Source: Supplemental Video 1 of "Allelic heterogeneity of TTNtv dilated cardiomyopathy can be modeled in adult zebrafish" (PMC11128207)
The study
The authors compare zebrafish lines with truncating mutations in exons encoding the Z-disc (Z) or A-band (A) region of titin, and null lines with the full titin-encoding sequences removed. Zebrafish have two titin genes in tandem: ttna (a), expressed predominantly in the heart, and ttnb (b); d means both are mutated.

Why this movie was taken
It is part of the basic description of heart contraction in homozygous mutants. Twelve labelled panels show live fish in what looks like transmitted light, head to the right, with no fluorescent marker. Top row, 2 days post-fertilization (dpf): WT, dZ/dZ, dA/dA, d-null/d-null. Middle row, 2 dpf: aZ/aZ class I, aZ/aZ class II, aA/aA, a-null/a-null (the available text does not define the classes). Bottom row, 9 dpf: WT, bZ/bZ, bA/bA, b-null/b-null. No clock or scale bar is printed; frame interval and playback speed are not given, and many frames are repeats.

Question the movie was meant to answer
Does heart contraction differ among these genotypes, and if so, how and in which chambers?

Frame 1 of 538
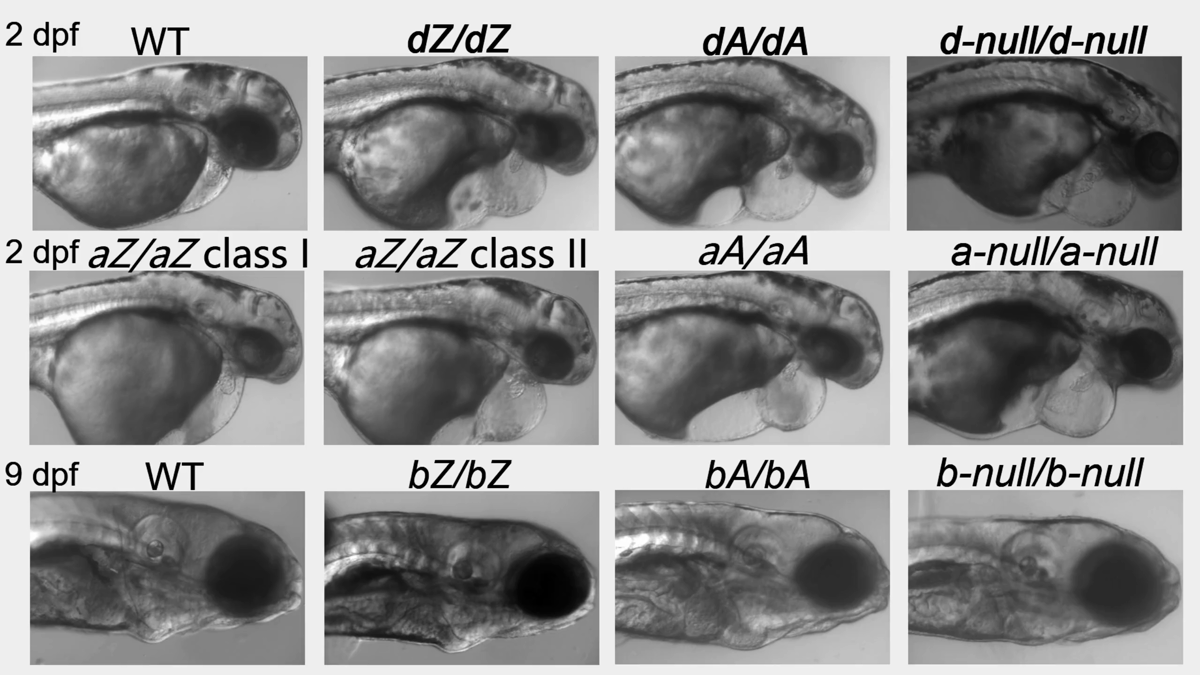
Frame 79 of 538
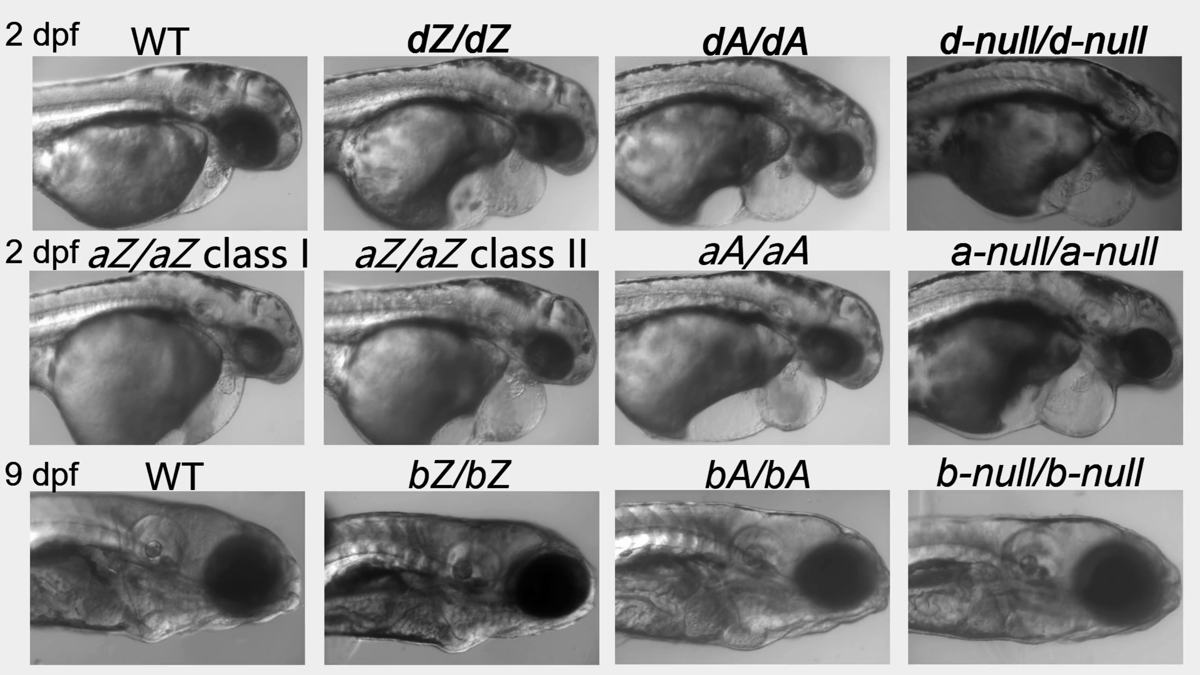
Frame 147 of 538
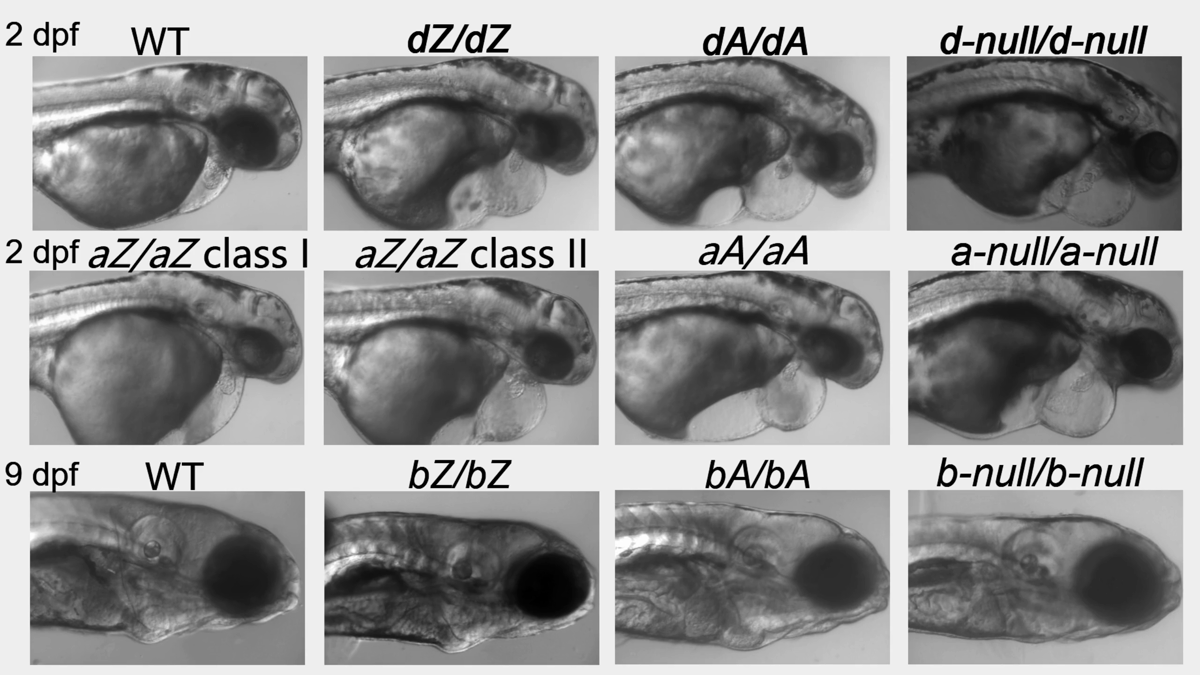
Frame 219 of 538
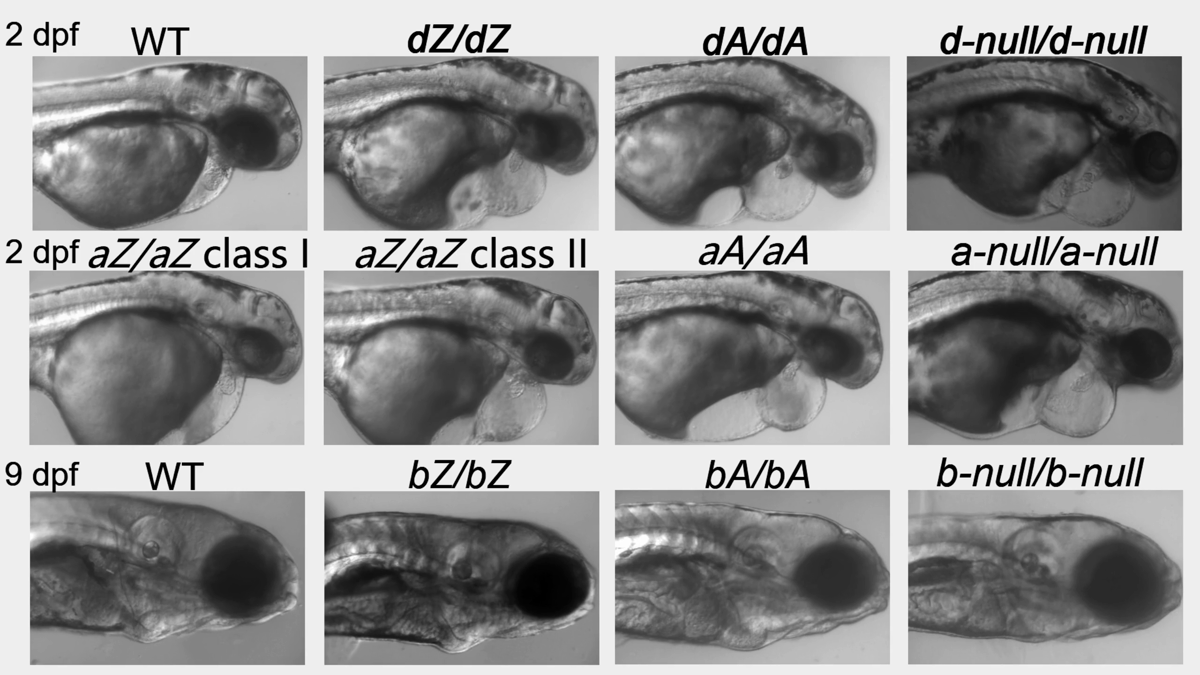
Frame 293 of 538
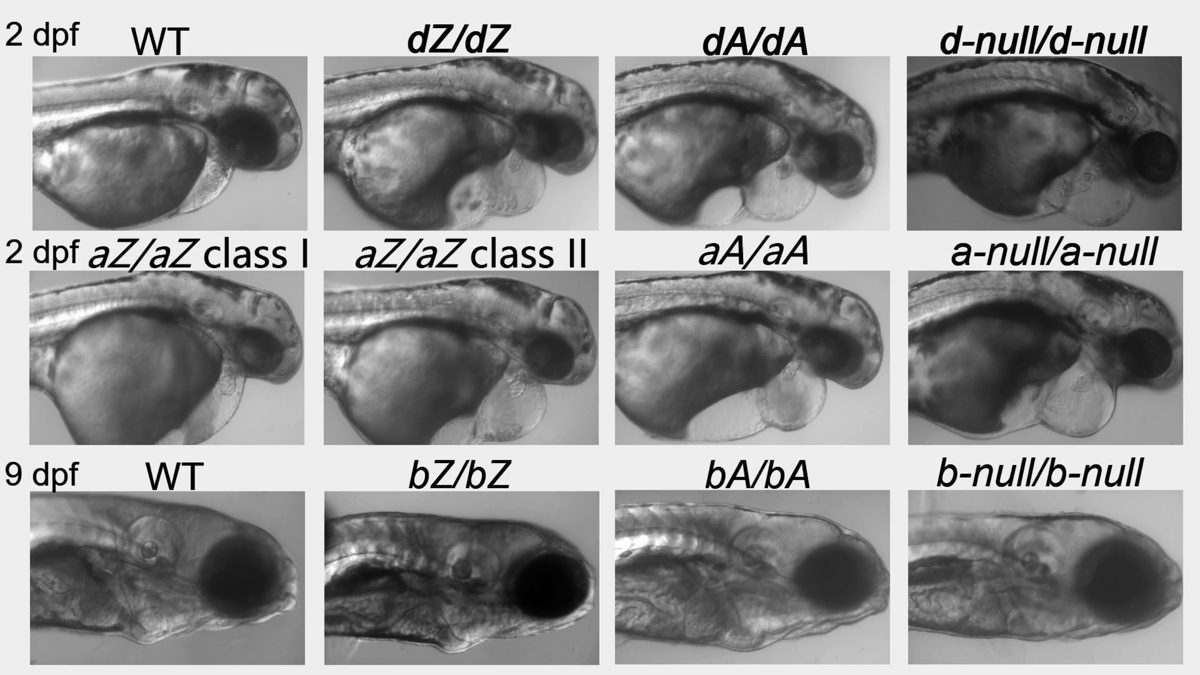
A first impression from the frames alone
Two embryos with the same Z-disc genotype label show different pump strength. Seen: the class I ventricle shortens weakly but regularly (about 9% area change in the earlier measurements) and its sac is less swollen. The class II ventricle hardly shortens and its sac is ballooned. Inference: truncation position alone does not set severity. Variable short internal titin (Cronos), exon skipping, allele differences or genetic background could modify it. A-band and null embryos are not shown with a mild class, which would fit a rescue route specific to Z-disc truncations, but one animal per class cannot establish that.

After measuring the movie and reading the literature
Same titin mutation, two strengths of heartbeat
Two zebrafish embryos with the same early truncation in their main heart titin gene differ in heartbeat, one weak but regular and one almost still, and the source paper already reports this split (48% and 52% of 183 embryos) without explaining it.

What cannot be tested comes first: no per-embryo titin measurement, clutch record or time course is available, so the cause of the split stays open.

Titin is the giant spring and ruler of the heart muscle unit, and zebrafish carry two copies of its gene, ttna and ttnb. The first reader noticed that two embryos, both homozygous for a Z-disc truncation of ttna, pump differently. That is real, in one embryo of each class. The class I ventricle changes area by about 6-7% in a regular cycle; class II changes by about 2% with no dominant rhythm, against 1% or less in nearby still tissue. Their ranges do not overlap when the outline is shifted or resized. Some outlines in the dZ, dA and a-null panels do reach class I amplitudes, without its regular rhythm. The class I sac is smaller than that of class II but still nearly twice wild type by one hand outline.

It is not new. The source paper defines class I as weak contraction and class II as nearly silent: 48% and 52% of 183 aZ/aZ embryos, against 2% and 98% of 50 aA/aA. Both aZ panels are one allele at one age. About half of aZ/aZ hearts keep striated sarcomeres. Plotted shortening looks like two clusters, an impression from twelve fish.

The interpretation is half right. Position shifts the odds strongly without fixing the outcome. A-band embryos include a rare mild case, so the mild class is not exclusive to Z-disc truncation, and a-null embryos were not counted.

One inference remains. When ttnb is also truncated at the Z-disc, class I falls to 0 of 50, although these larvae keep the shorter titin band and lose about 90% of ttnb transcript. Short titin alone may therefore not sustain the weak beat. Other work finds ttn.1 (ttnb) in the heart at 24 hours and does not detect cronos there by in situ hybridization; variable paralogue expression underlies variable severity in mef2ca mutants. Three facts speak against ttnb as the answer: intact ttnb leaves 49 of 50 A-band mutants nearly silent, double mutants are a separate line, and losing ulk1a restores about 7% shortening in dA/dA hearts, so another modifier can raise contraction. The gel used whole larvae, not hearts.

Nearest papers: the source itself for the observation, and the 2026 ttn.2 series, which reports no classes in the passages read. Score this as already reported, with a weak untested lead attached.

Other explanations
All are proposed sources of the embryo-to-embryo difference; all untested; probabilities sum to 100%.
1. Variable ttnb dose or compensation, with downstream ttna product also required (25%). For: class I 0/50 in dZ/dZ versus about 88/183 in aZ/aZ (p = 1.5e-12); ttnb M-line transcript about 0.1 of WT in dZ/dZ; ttn.1 expressed in heart at 24 hpf; precedent in mef2ca mutants. Against: intact ttnb leaves 49 of 50 aA/aA nearly silent; dZ is a separate line; ttn.1 undetectable in heart by 3 dpf; dA/dA hearts regain about 7% shortening and striations when ulk1a is lost, although dA/dA shows neither titin band.
2. Variable Cronos alone (15%). For: low class I in aA; lower titin band kept in dZ/dZ. Against: dZ/dZ keeps that band in whole larvae yet 0/50 class I; cronos not detected in heart by in situ and not raised in heart-enriched samples.
3. Exon skipping or residual full-length ttna (10%). No data here; little variation among another lab's ttna alleles.
4. Other background modifiers, autophagy included (35%). For: near-half split; ulk1a loss modifies dA/dA. No clutch data.
5. Stage scatter or progressive decline sampled at 48 hpf (15%). No time course.
Separately, passive motion, focus or compression artefact as the source of class I beating: rejected by regular area cycles and static controls.

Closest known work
Nearest: PMC11128207 (source; opened): same finding with counts. Nothing about the observation is left as new; only the unproved ttnb inference from its Table 1 and Figure 4B.
PMC12854356 (opened in part): ttn.2 e5 and five other lines; e5-e201 homozygotes all have poor heart function from 3 dpf, no two classes in the passages read; cronos not found in heart; Ttn.1 peptides raised in e129 and e232. Its Figure 3D scatter was not seen, so a spread within e5 is not excluded.
PMC4720518 (opened in part): Cronos promoter; N- and C-terminal ttna mutants both had severe heart deficits at 72 hpf; position effect in skeletal muscle, where ttnb knockdown disrupted N-terminal mutants. Differs: muscle, not 2 dpf heart.
PMC7912658 (review, opened in part): reports Cronos partly rescuing stem-cell cardiomyocytes with Z-disc truncation; says it was unclear whether double mutants have worse hearts.
PMC9555865 (opened in part): variable paralogue expression underlies mef2ca mutant variability; same logic, different gene and tissue.

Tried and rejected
Raw motion as contraction: rejected, because dA (1.82) nearly equals class I (2.08) in intensity SD but has about 2% area change at the chosen outline, so is probably mostly displacement. All-frame differencing: rejected, repeats and codec refreshes dominate. Heart rate: rejected, coarse sampling. Smooth optical flow underestimates amplitude; ranking only. The first outline-shift script failed on a formatting error and was rerun. Searches for Shih 2016 and for pickwick variability did not return those papers, so neither was read.

